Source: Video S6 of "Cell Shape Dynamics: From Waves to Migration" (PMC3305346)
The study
The authors film Dictyostelium discoideum amoebae, extract each cell's outline with an active-contour (snake) algorithm, and measure how local boundary shape changes over time, with and without contact with a surface.

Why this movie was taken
To look at a cell of which a large part is not touching a surface, in standard salt. An aca- cell (makes no cAMP itself) was on a microfabricated acrylic resin ramp ending in a 75 µm tall cliff. A needle releasing cAMP, above and beyond the edge, guided it over the edge. Single panel: grey phase contrast (10x objective, no dye in cliff experiments) with the computed outline drawn on the cell. Outline colour is local boundary curvature, not a fluorescent marker; red is high curvature (outward bulges count as positive), and blue is the other end of the scale. The cliff edge and needle are not labelled in the frames; the horizontal band near the top is probably the edge region, but this is unsure. One frame every 1.55 s, 95 frames, about 2.4 min. Yellow scale bar 5 µm.

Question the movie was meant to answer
How do the shape and boundary curvature of a cell extended over an edge change over time, if at all?

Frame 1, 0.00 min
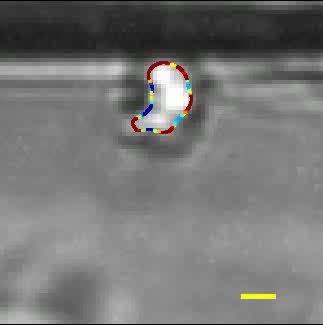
A Dictyostelium amoeba moves by polymerising branched actin, through Arp2/3, beneath the membrane at its front, while myosin II contracts the cortex at its rear and sides. cAMP receptors on its surface bias where new protrusions form, through Ras and PI3K among other pathways. This aca- cell makes no cAMP of its own, so the needle should be its main directional cue. Adhesion normally lets a crawling cell grip the substrate and turn protrusion into forward movement. A cell hanging over the cliff keeps its signalling and cortex but loses that grip along much of its length, so the experiment can ask which shape changes the cortex makes without a surface.

The cell is already polarised and bent, about 10 µm long and half as wide. One rounded end meets the probable edge region, and the other carries a short, blunt lobe turned to one side. High outward curvature marks both ends and separate bulges along the convex flank, with flatter or indented boundary between them; the deepest indentation lies where the lobe joins the body. The lobe is probably a pseudopod, but a single frame cannot show whether it is growing or retracting, or which part of the cell is attached.

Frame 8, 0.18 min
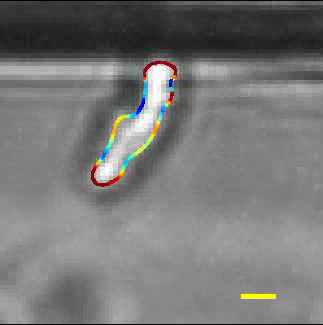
The cell is now extending away from the edge while its other end stays put. That end is therefore probably the anchored one, and the short lobe was a growing pseudopod. Projected length nearly doubles, to about 19 µm, in 11 s. Advance is fastest in the first few seconds, too fast to attribute confidently to actin polymerisation alone, so part of it may be the cell swinging into the image plane.

The pseudopod first lengthens as a narrow process, swells into a rounded head by 0.10 min, then sends a narrower tip out of that head. The part near the edge thins meanwhile, consistent with cortical contraction pushing cytoplasm forward as actin assembles at the front.

The head's shoulders stay nearly in place, drifting slightly toward the edge and flattening as the tip moves on. High curvature made at the front is thus left behind along the sides, a possible start of a travelling shape wave, though one bulge over a few seconds cannot establish that.

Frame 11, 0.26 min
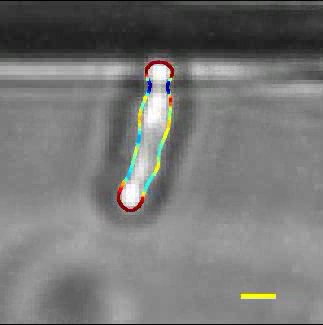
The amoeba straightens as it extends, swinging its free front sideways about the stationary end so that the bend at the old lobe almost disappears. The front first broadens toward the opposite flank, then pushes outward from there, which fits a new protrusion with a different bias from the earlier lobe. The whole body shifts as well, so local growth is not enough. Uneven cortical tension along the two flanks probably helps, and little or no grip resists the swing. Projected length rises by only about 2 µm, to roughly 21 µm, partly perhaps through tilting.

The shoulder left by the earlier head closes from about 9 to 5.5 µm from where the cell crosses the edge in 4.6 s, while the tip moves about 2 µm farther out. Swinging or stretching alone would not carry the two in opposite directions, so the high curvature is probably travelling rearward along this flank as the front advances.

Just outside the probable edge, the body narrows into a waist indented on both sides. Myosin II contraction or stretching could produce it, but it lies on a dark strip of the edge, so edge optics may exaggerate it.

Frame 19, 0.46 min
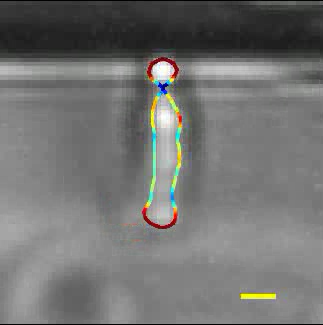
The free front grows for a few seconds more, then stops advancing, while the body swings back and forth about its anchored end. The cell lengthens from about 21 to 24 µm by 0.36 min and then holds roughly that length. The sideways motion reverses several times, ending with a displacement of about 5 µm in under 2 s, too fast for actin assembly alone. The whole body is probably pivoting, with no grip to damp it; fluid motion or alternating cortical tension could drive this, and the movie shows neither. These reversals weaken my earlier reading of the swing as a new protrusion with a different bias. The front also fades at the end, so it may have tilted out of focus.

The waist narrows from 0.38 min, consistent with local contraction or stretching, but it stays on the dark strip of the edge however the body swings, so optics could also pinch it. The final crossed outline is a tracing failure, not evidence that the cell was severed.

The travelling shoulder comes to rest about 4 µm from the edge crossing by 0.31 min, so this first rearward wave appears to end beside the attachment. A bulge midway along the opposite flank stays about 9-11 µm out, with no clear travel.

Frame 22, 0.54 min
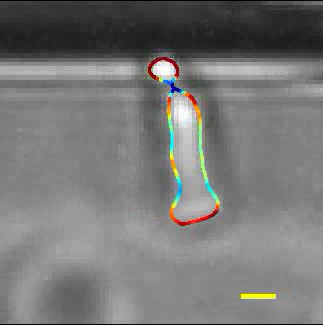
The amoeba pivots again about its narrow waist, and its free front then spreads. The knob at the edge stays put while the body and front shift sideways; the front moves about 2 µm, pauses, then moves nearly 3 µm more. Length stays near 24 µm, so there is no clear net extension.

In the last 1.5 s the front widens from about 4 to 7 µm with two corners. Actin could be driving two protrusions, but the speed, and the dimming of a front that had been bright, suggest that a flattened front has rolled to show its broad face, or tilted out of focus.

On the leading side of the swing, the high-curvature shoulder shifts 2-3 µm toward the waist over the interval. A rearward curvature wave would do this, but so would bending at the waist, and the bulge midway along the opposite flank strengthens almost in place. The pinched outline persists, so the waist is probably very thin or hidden by edge optics.

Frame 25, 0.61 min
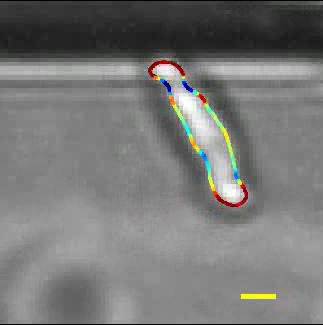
The amoeba keeps pivoting about its edge end, and its free front swings about 6 µm sideways, roughly half of that in the first 1.5 s, before slowing. Length changes little, from about 24 to 23 µm, so this is mainly swinging or bending of the whole body, not growth. The rear turns along with the front, as pivoting at the edge would do.

The front alternates between broad and dim and narrow and bright, which favours rolling or tilting of a flattened front over two new actin protrusions.

The trailing-flank bulge, which I had called almost stationary, draws only about 1-2 µm closer to the waist, and most of that comes as the waist itself is re-traced. So small a shift in a rolling cell is weak evidence for a rearward wave, weaker than the shoulder that ran to the attachment earlier.

The waist is traced as an open neck about 3 µm wide and the knob broadens, confirming continuity. Cytoplasm may be passing through it, or the neck may simply be better resolved.

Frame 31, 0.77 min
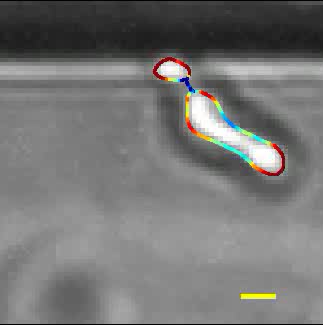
The amoeba turns its free front sideways, and the resulting bend then travels back along the body toward the anchored end. The front probably starts this by directing a new pseudopod to one side, helped by some passive swing, because it points clearly sideways within a few seconds.

The outer corner of the bend and the matching indentation on the opposite flank move rearward together, step after step. The corner covers about 9 µm in 8 s, ending roughly 5 µm from the waist. The arm beyond the bend lengthens as the part behind it shortens, while contour length stays near 22-23 µm. Growth at the tip alone would not do this, so it is much stronger evidence for a travelling curvature wave than the earlier trailing-flank bulge, which fades almost at once.

Actin assembly at the front with cortical remodelling behind probably carries the wave, though passive bending could contribute. The shoulder beside the waist stays put. The neck's sudden collapse in the outline is probably another tracing failure, perhaps over real thinning.

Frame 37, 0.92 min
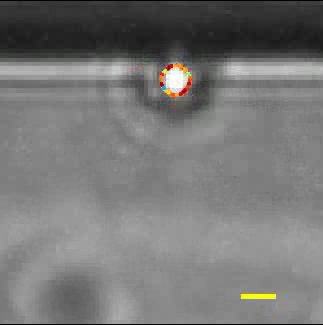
The amoeba's bend moves a little farther back and flattens out near the waist, and then the whole cell swings out of the image plane about its anchored end. The outer corner goes from about 5 to 3.5 µm from the waist and then stalls. The body straightens around it, so the wave appears to end near the attachment, although pivoting may add to the straightening.

From 0.84 min projected length falls from about 22 to 15 µm as the tip dims, then to a round spot about 4.5 µm wide beside the edge within 1.5 s. True rounding up would need most of the cell's volume to vanish, so we are probably looking down its long axis. The needle lies above, but the speed suggests passive tipping with little grip, and the direction, up or down, is unclear. Curvature on the spot's outline therefore says nothing about waves.

The waist reopens before the tipping, supporting a tracing failure earlier. The edge knob narrows from about 5 to 3.5 µm, perhaps as the rear drains forward or loosens its hold.

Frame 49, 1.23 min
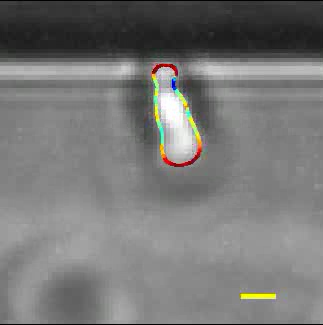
The amoeba swings its free body back into the image plane. It stays nearly end-on for about 12 s, as a spot or short oval that shifts about 6 µm along the edge and partly back, then as a bright bead about 4 µm wide joined to the knob by a pinched waist. The knob cannot be traced separately for the first 8 s, but it reappears within about 1 µm of its old place, so the cell probably stayed attached. In the next 6 s projected length rises from about 9 to 14.5 µm. That is too fast for actin-driven growth alone and supports my reading that the cell had tipped rather than rounded up. Flow or uneven cortical tension could drive the return. Because it is still far short of 22-23 µm, the cell either remains tilted or has shortened.

It reappears bent and then straightens as the front swings about 4 µm sideways and broadens, so I cannot separate a new pseudopod from rolling. The deepest indentation stays beside the waist, and no curvature wave can be followed here. The reopened neck, about 3 µm wide, makes lasting constriction unlikely.

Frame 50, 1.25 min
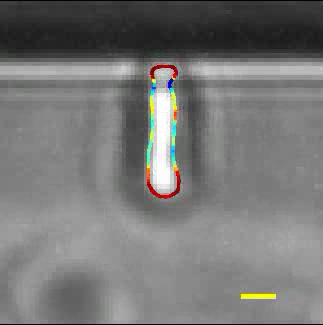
The amoeba swings its free body further into the image plane and straightens. Projected length rises from about 14 to 18.5 µm in 1.55 s, a rate near 170 µm/min and several times faster than pseudopods usually extend by actin assembly (about 30 µm/min on a surface; PMC3212573), while the edge knob stays put. The tip also shifts about 2.5 µm sideways, bringing the body nearly perpendicular to the edge. This is probably the whole cell still pivoting about its anchored end; flow or the cell's own uneven cortical tension could drive it.

The front narrows from about 5 to 4.5 µm and the body behind it becomes an even, bright rod about 3.5 µm wide, as expected if a flattened cell rolls edge-on or comes into better focus. Length remains below 22-23 µm, so some tilt or real shortening persists.

A weak flank bulge sits farther from the waist, roughly in proportion to the longer projection, so it gives no evidence of a wave. The waist is now indented on both sides, probably because the bend there has straightened.

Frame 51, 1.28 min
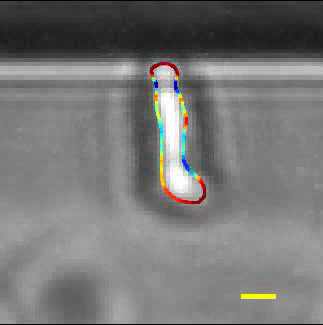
The amoeba turns its free front sharply to one side while its edge knob stays anchored, making a new bend just behind the tip. The body swings about 1.5-2 µm the same way, but the front's leading side moves nearly 4 µm, so the front bends relative to the body and does not only pivot with it. Projected length rises only from about 18.5 to 20 µm.

A side-directed pseudopod driven by actin assembly could begin this, but about 2 µm of extra displacement in 1.55 s is fast for polymerisation alone. Pressure-driven flow into the front, passive bending or a rolling, flattened front may contribute; the lobe's dimmer end suggests that it is thin or tilted.

The shallow concavity on the turning side deepens about 11 µm from the waist, opposite a broad outer corner. This resembles the start of the earlier travelling bend, but it has not yet moved rearward. The same-flank bulge strengthens and lies about 1 µm farther from the waist, so it is not a rearward wave either.

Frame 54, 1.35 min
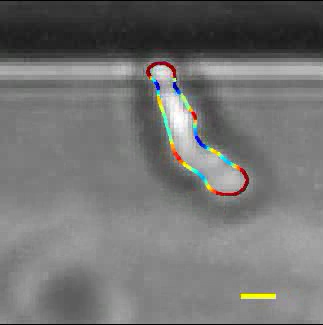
The amoeba's new bend now travels back toward its anchored end, repeating the earlier sideways turn. The outer corner goes from about 14.5 to 10 µm from the waist in 4.7 s, unevenly, and the opposite indentation from about 11 to 8.5 µm. The first corner step is uncertain because that curve was initially broad. Meanwhile the arm beyond the bend grows from about 6 to 10 µm, and contour length rises only slightly, to about 22 µm.

The turning-side bulge stays 5-5.5 µm from the waist as the indentation closes on it; simple foreshortening would not do that. A second bend moving in the same direction strengthens the case for a recurring curvature wave, probably carried by side-directed actin protrusion and cortical remodelling behind it.

In the last 1.5 s the body also leans about 15° toward the turning side, so passive pivoting adds to the front's displacement. The rounded front and the arm behind it dim, suggesting flattening or tilt.

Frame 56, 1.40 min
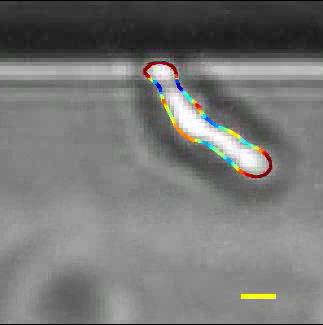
The amoeba's bend keeps travelling toward its anchored end and becomes shallower. In 3.1 s the outer corner moves from about 10.5 to 8 µm from the waist and the opposite indentation from about 8.5 to 6.5 µm. Both lose curvature, and the arm beyond the bend lengthens by about 2 µm while contour length stays near 22.5 µm. The cell is therefore redistributing its length across the bend, not visibly growing.

The arm keeps almost the same direction while the part behind it leans another 15-20° to match. A rearward wave of cortical remodelling would do this, but the growing lean also fits pivoting at the waist, which probably contributes to the front's roughly 4 µm shift. The turning-side bulge, steady before, now draws about 1 µm closer to the waist, supporting rearward movement of shape features on that flank.

The front narrows slightly and brightens within 1.5 s, so its earlier dimness was probably reversible rolling or tilt rather than lasting thinning.

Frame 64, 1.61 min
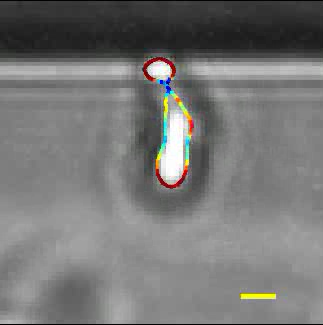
The amoeba's second bend runs into the waist and flattens, as the first did, so both waves appear to end near the attachment. Within 1.5 s the outer corner goes from about 8 to 5 µm from the waist while the tip hardly moves, so the front's swing does not carry it. The corner then slows at about 4 µm, opposite the turning-side bulge, leaving a briefly wider rear body that slims by 1.53 min. Cortical remodelling could do this, though pivoting at the waist still contributes.

The cell then swings back almost perpendicular to the edge, fastest after 1.53 min (about 20° in 3 s). Projected length drops from about 22 to 17 µm, then recovers to 18.5. This is probably passive pivoting with tilt, although contraction could contribute; the front's broadening and renarrowing fits rolling.

A new bulge sharpens about 6 µm from the waist on the flank opposite a shallow indentation. It may begin a reverse bend, but tilt obscures its origin. The body tapers and dims toward a waist traced as pinched, again without proof of severing.

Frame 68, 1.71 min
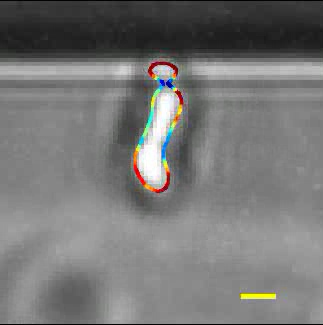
The amoeba now carries a reverse bend rearward, marked mainly by a bulge on its outer flank. After staying about 6.5-7 µm from the waist for 1.5 s, the bulge closes to about 3 µm in the next 4.7 s and broadens into the rear shoulder. The indentation ahead of it deepens but stays about 9-10 µm out, so foreshortening or pivoting alone does not explain the movement; rolling still could contribute. The rear of the body, at first leaning 10-15° one way, turns to about 15° the other way and lines up with the part beyond the bulge, which already pointed there. This supports the reverse bend I suggested, although the indentation on the opposite flank stays shallow.

The bright body also fills in toward the waist while the edge knob shrinks and dims. Myosin II contraction could be draining rear cytoplasm forward as adhesion loosens, although tilt or focus could look similar.

The front moves out about 2 µm and falls back, with no net extension, then swings aside. Its tip points toward the bulge's flank, with a new outer corner opposite the indentation, possibly starting another bend.

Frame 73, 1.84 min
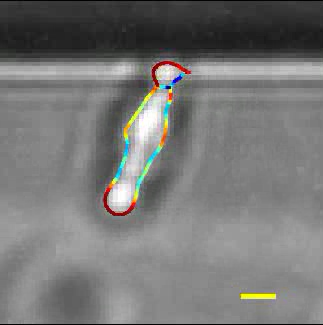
The amoeba now renews its leading edge from the side, and the displaced old tip is left as a corner on one flank. The front first spreads from about 4.5 to 7 µm with two corners. By 1.76 min the corner I had read as the outside of a possible new bend has become the tip, so that reading was wrong. This resembles a split pseudopod in which one side wins, probably through biased actin assembly, though rolling may exaggerate the broadening.

The losing corner waits about 12.5-13 µm from the waist until 1.79 min, then flattens almost out of sight; 1.5 s later a bulge stands about 7.5 µm out on the same flank, while the tip has continued outward. If this is the same feature, it moved against the stretching, as a curvature wave would, but the gap leaves the link uncertain. The opposite bulge sharpens nearly in place, about 8 µm from the waist.

Projected length recovers to about 22 µm as the front narrows into a rounded head, probably through protrusion plus untilting. The knob persists and brightens, weakening my draining idea; its sudden point may be a tracing error.

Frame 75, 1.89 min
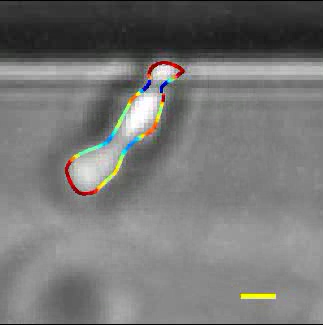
The amoeba turns its free front away from the flank where the old tip had been, while the bulge on that old-tip flank begins to move rearward. The front swings about 6 µm in 3 s as length stays near 22-23 µm. The part beyond mid-body turns by about 20-25°, the rear by only 5-10°, so bending adds to pivoting. A side-directed pseudopod may contribute, but the front's widening to about 6 µm and late dimming also fit rolling or tilt.

The old-tip flank's bulge, nearly stationary until 1.86 min, then closes from about 7.6 to 6.7 µm from the waist, and the turning-side indentation from about 13 to 11 µm. The bulge would be the outer corner of another travelling bend, but this rests on one step. Facing indentations leave a neck about 3 µm wide, perhaps through cortical contraction.

The bulge on the turning side, sharp at 1.84 min, disappears by 1.86 min rather than visibly travelling on. The waist reopens, supporting another tracing failure.

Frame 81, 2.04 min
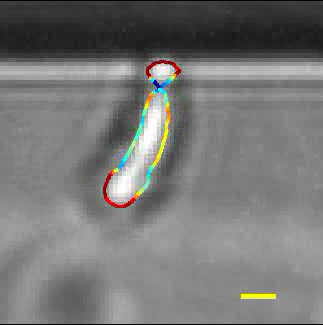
The amoeba leans farther away from the old-tip flank and then swings back, still held by its edge knob. The body's lean from the perpendicular grows from about 40° to nearly 60° over the first 5 s, then reverses to about 20° in 3 s. The tip covers roughly 11 µm in that return at nearly steady total length (20-22 µm), and rear and front turn together, so the whole body is probably pivoting; flow or its own uneven cortical tension could drive it.

During the lean, the bend seems to continue rearward: the turning-side indentation closes from about 11 to 7 µm from the waist by 1.94 min, while the bulge on the old-tip flank fades into the rear shoulder. This supports another curvature wave, although the indentation is shallow and straightening could contribute. A newer indentation behind the front shows no sustained rearward travel.

The mid-body neck vanishes within 1.5 s as the broad front becomes a bright, even rod, so rolling now seems likelier than the cortical contraction I suggested. The front widens, dims and renarrows again during the return, while the waist outline pinches without proof of severing.

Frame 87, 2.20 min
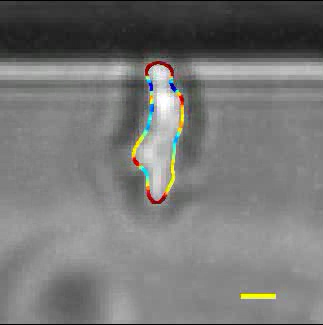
The amoeba carries another bend rearward along one flank, then renews its front beside the old one. The indentation behind the front, which I had said showed no sustained travel, closes from about 13 to 7.5 µm from the waist by 2.17 min, and a bulge just behind it also draws closer. Projected length drops from about 23 to 16 µm after 2.07 min, so foreshortening contributes, but the indentation ends nearer still, at about 6.5 µm, as the cell re-extends, which favours a curvature wave.

Meanwhile the front flattens or tilts, dimming and broadening into two corners. In the last 1.5 s one corner extends by 3-4 µm as a narrow process, while the other is left as a flank bulge, much as at 1.84 min. Biased actin assembly probably selects the winner, though untilting must add to so fast an advance.

The waist reopens to about 3 µm, so the knob remains continuous with the body.

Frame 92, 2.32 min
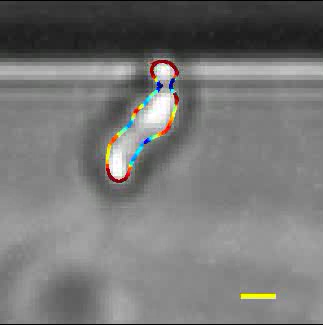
The amoeba now carries the losing corner of its split front rearward as a sustained curvature wave. The bulge closes on the waist at every step, from about 12 to 5.5 µm in 8 s. For the first 4-5 s the tip moves outward, taking length from about 20 to 21.5 µm, so foreshortening cannot explain the bulge's early travel. A weaker bulge on the opposite flank also moves rearward, from about 12 to 6.5 µm after 2.22 min, which argues against simple bending. Cortical remodelling behind new actin protrusions probably carries both bulges; without grip, nothing holds them in place. Likewise, in tail-attached Dictyostelium cells pseudopod tips become side bumps that travel to the rear, though at only about 13 µm/min (PMC3212573), against about 50 µm/min here. This is clearer than the earlier split, where the losing corner was briefly lost.

The winning front turns toward the losing corner's flank, then partly back, leaving an S-shaped body whose new front bend has not yet travelled. Pivoting contributes to the turn, and late shortening to about 18 µm suggests tilt or contraction. The front narrows and brightens, consistent with rolling, while the waist thins again to about 2 µm.

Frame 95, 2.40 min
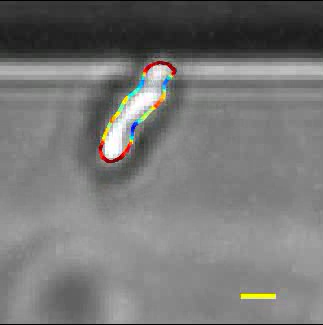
The amoeba carries the bulge on the flank opposite the losing corner almost to its attachment, completing a second curvature wave. That bulge closes on the waist at every step, from about 6.5 to 3 µm in 4.7 s, and merges into the rear shoulder. Projected length also falls, from about 18 to 16 µm, but the bulge's distance halves against about one-sixth for the tip's, so tilt or contraction alone is not enough. The losing corner's own bulge flattens meanwhile and closes only from about 5.5 to 4.5 µm, little more than the shortening predicts, so it fades before it is seen to reach the attachment. The new front bend is also uncertain: its outer corner closes from about 11 to 7.5 µm, but its indentation closes only in proportion to the shortening.

The waist reopens to about 4 µm and its centre shifts sideways, so some late bulge movement may be the rear reshaping. Cytoplasm could be entering the neck, or tilt could simply show it better.

Near the film's end, repeated rearward waves suggest that actin protrusion and cortical remodelling can sustain them without a surface beneath most of the cell, though its edge end stays anchored.

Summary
A Dictyostelium amoeba assembles actin at its front and remodels its cortex behind; grip normally turns this into crawling. Here an end knob stayed at the probable edge whenever it could be traced, while the rest hung free, and the cell, about 10 µm long at first, reached 24 µm by 0.36 min. Early growth was partly real protrusion and partly swinging into view. Meanwhile the shoulder of the first pseudopod travelled rearward until 0.31 min. The front then made little net advance. From 0.61 min it turned sideways, and the bend travelled rearward until it flattened near the waist. The cell tipped nearly end-on at about 0.9 min and returned by 1.25 min. A second bend travelled rearward from 1.28 to 1.53 min, and a reverse bend followed at 1.61-1.71 min. The front split at about 1.76 and 2.18 min, and each time one corner won. The first loser was lost for a frame before a bulge on its flank moved rearward; the second travelled rearward until about 2.32 min and then faded, while a bulge on the opposite flank ran on to the attachment by 2.40 min. Pivoting and rolling overlapped with all this, and outlines pinched at the waist were probably tracing failures on the dark strip of the edge.

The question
The movie answers this partly: shape changed continually, and high-curvature regions repeatedly formed at or near the free front and moved toward the anchored end. The best evidence is at 0.08-0.31, 0.61-0.84, 1.28-1.53 and 2.20-2.40 min. In the two bends the front turned first, then mid-body, then the rear, over about 10 s, which rigid pivoting would not do. In the first and last events bulges moved rearward while the tip moved outward. Rearward movement relative to the waist was very roughly 30-70 µm/min. Curvature waves therefore do not seem to need a surface beneath most of the cell. This agrees with tail-attached and free Dictyostelium, whose pseudopods become side bumps that travel rearward, though at about 13 µm/min (PMC3212573). However, the edge end probably stayed attached, so the movie cannot exclude a role for adhesion there. It is one cell in projection; tilt, rolling and pivoting confound several events, and end-on frames (0.92-1.15 min) are uninformative.

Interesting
1. The front renewed itself by splitting, and the losing corner became a flank bulge (2.17-2.32 min; probably also 1.76-1.89 min). Waves may thus begin as rejected protrusions. Moderately sure: the later case is clear, but rolling can mimic a split. In other work surface label stays put while a projection moves back past it (PMC3770602), so the shape may travel rather than the membrane. Test: image F-actin and a Ras-activity reporter in 3D.

2. Waves faded near the waist. The attachment, or a contractile rear cortex, might absorb them; alternatively, bulges simply flatten where the body narrows. Low to moderate confidence, because the waist always lies on the edge's dark strip and tracing is poor there. Test: image myosin II, compare myosin-null cells, and film cells held at mid-body or fully suspended.

3. The free body swung several micrometres within seconds and once tipped end-on (0.46, 0.92, 2.04 min). I am fairly sure this is too fast for actin growth alone; whether flow or uneven cortical tension drives it is unknown, and some tail-attached cells wave actively from side to side (PMC3212573). Test: track nearby beads, stop the needle flow, and compare cells with inhibited actin or myosin.

